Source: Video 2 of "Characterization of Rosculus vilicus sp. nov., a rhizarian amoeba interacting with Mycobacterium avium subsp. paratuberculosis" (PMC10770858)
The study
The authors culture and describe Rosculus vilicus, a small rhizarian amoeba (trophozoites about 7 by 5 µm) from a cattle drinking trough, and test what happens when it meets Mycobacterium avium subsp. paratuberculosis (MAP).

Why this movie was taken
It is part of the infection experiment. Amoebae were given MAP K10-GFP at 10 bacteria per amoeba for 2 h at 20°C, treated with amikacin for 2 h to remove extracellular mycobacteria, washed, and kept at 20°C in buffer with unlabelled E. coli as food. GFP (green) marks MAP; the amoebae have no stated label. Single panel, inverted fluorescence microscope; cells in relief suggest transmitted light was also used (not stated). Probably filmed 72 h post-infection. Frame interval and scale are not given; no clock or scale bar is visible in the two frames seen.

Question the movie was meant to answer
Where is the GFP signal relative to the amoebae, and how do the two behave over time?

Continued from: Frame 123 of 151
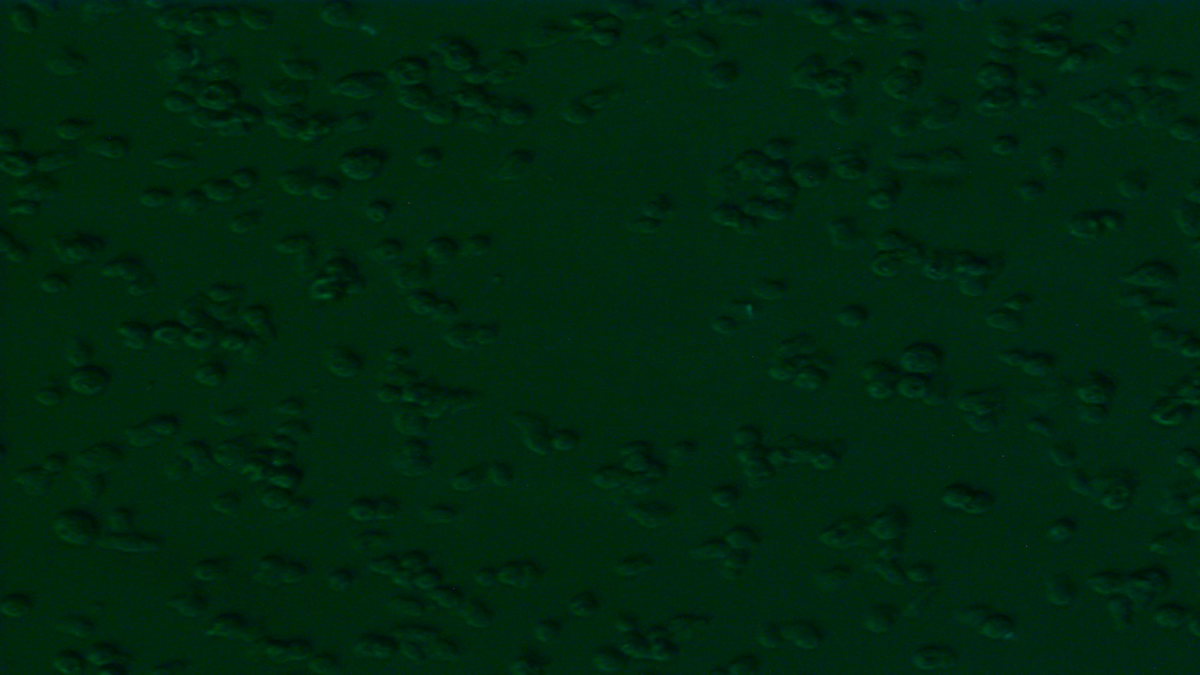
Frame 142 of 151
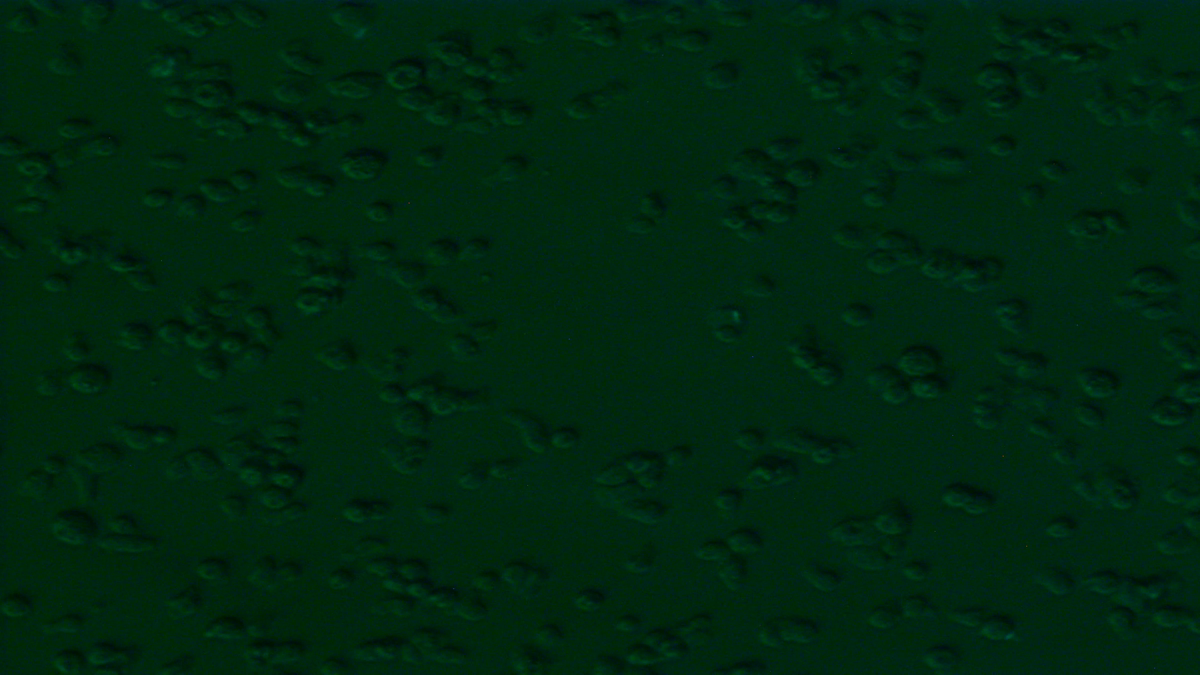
The MAP rod in the gap stays with its thin amoeba, which crawls about half a cell length and comes to lie against the small rounded cell it had parted from. The rod keeps its place on the host's rear edge and remains nearly upright while the host takes a compact shape. The rounded cell is a neighbour, so meeting it is contact between two amoebae and no transfer of MAP is visible.

The large amoeba beside the upper cluster settles against the rod that long had no host. Its margin touches the rod repeatedly, then the rod lies along the cell's lower edge and shifts with that edge. That could be adhesion before phagocytosis, although a cell creeping over a bacterium would look alike. In the upper cluster, the MAP signal almost disappears early and then returns at the edge of an amoeba moving away, which fits a return toward focus and argues against the earlier fading being digestion. The focus below the right-hand groups stays on its amoeba's rim.

The amoebae keep crawling independently: right of the gap, a loose group draws into a compact diagonal row, while two overlapping cells nearby pack into one rounded outline. Overlap explains this without fusion.

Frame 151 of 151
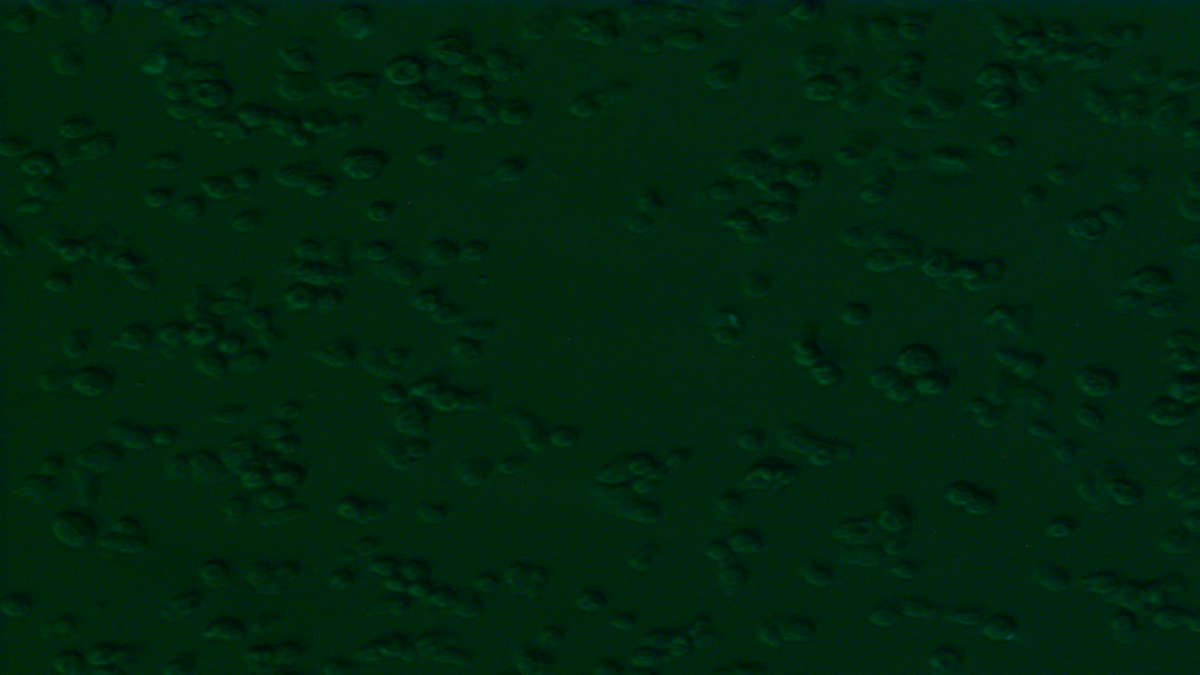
The MAP rod in the gap ends on the edge of its thin amoeba, upright and still distinct, with the small rounded cell pressed against that host as a neighbour. Host and rod barely move over this interval, and the rod's contrast falls by about a fifth, too little to suggest digestion.

The rod that long had no host now lies within the lower corner of the large amoeba's outline, and its sharp streak broadens into a softer glow. The amoeba could be enclosing it, but a bacterium beneath the cell or slightly out of focus would look the same, so I would call this sustained contact and possible early uptake. In the upper cluster, the recovered MAP signal stays at the rear edge of its amoeba as the cell shifts on, again compatible with carriage. The focus below the right-hand groups remains on its amoeba's rim.

The amoebae remain motile to the end. In a clump left of centre, a rounded body opens midway into two cells lying side by side, probably overlapping amoebae parting, although late division is possible.

Overall, the few MAP foci mostly stay with amoebae that remain intact and crawling, with no clear killing, growth or release of bacteria. The movie supports association, but cannot prove that MAP is inside or alive.

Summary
*Rosculus vilicus* feeds by crawling over surfaces and enclosing bacteria, and here it meets MAP, which survives in macrophages by blocking phagosome maturation (PMC8010319). From frame 1 to 151 (real time unknown) the amoebae stay intact and crawl slowly, probably by actin-driven extensions. Chains and clumps form and dissolve as cells slip past one another; several larger bodies open into smaller cells (frames 55–71, 142–151), most likely overlapping amoebae parting.

Only four MAP foci are distinct. The gap rod stays at the edge of one thin amoeba throughout, travels about two cell lengths net, and turns as that cell stretches and shortens. The upper-cluster focus travels about three cell lengths with a crawling amoeba; it dims where cells overlap (frames 88–129) and partly recovers by 142. The rod beside that cluster has no visible host until a large amoeba touches it (frame 91), loses it (104), then settles against it (129–151). A fourth lies on an amoeba's rim, clear from about frame 110. No lysis, proven uptake, release or bacterial growth is visible.

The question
The movie answers this partly. Three of the four foci lie on individual amoebae, and most amoebae have no distinct focus. Joint movement is clearest in the gap, where rod and thin amoeba move and turn together in frames 1–151; the long outline at frames 76–108 is this host end to end with a second cell, which then parts without taking the MAP. The upper-cluster focus moves with its cell to about frame 88 and again after 136; between these, overlap hides which cell carries it. The rod beside that cluster jitters and turns but ends within its own length of where it began, as expected of a non-swimming bacterium outside cells, and ends against an amoeba. A bright spot in the right-hand group is refractile cell material, because it lacks the spectral signature of MAP. Location inside or outside the cells, and bacterial survival, remain unanswered.

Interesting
1. MAP sits at the rear of its moving amoeba in two cases: the gap (frames 76–151) and the upper cluster (frames 55–86 and 142–151). A rear vacuole would do this, and so would a surface-bound bacterium trailing behind. Rearward sweeping of the membrane is a weaker explanation, since beads on *Dictyostelium* are not carried back by the flowing cortex (PMC12849310). Confidence in the position is fair, in the cause low. Test by staining outside bacteria with anti-MAP antibody without permeabilization, plus confocal stacks.

2. An amoeba meets an apparently free MAP rod, leaves it, and later settles on it (frames 88–151). This suggests that contact does not guarantee uptake. The contact is fairly certain; enclosure is not. Test with a membrane dye and z-stacks at the contact, comparing MAP with *E. coli*.

3. Few amoebae show MAP despite a dose of ten bacteria each. Two *Acanthamoeba* species ingested only about 5–9% of MAP given at this ratio in 3 h (PMC1534044), or under one bacterium per cell. The companion movie, probably 4 h after infection, has about seven foci among some 25 amoebae; here there are four among about 200 or more. Amoebae multiplying on *E. coli* would dilute MAP that does not grow as fast, but digestion, expulsion, GFP loss, other seeding or focus could also lower the proportion. Scarcity is certain; the cause is not. Test with total amoeba counts, MAP DNA and viable counts over time.

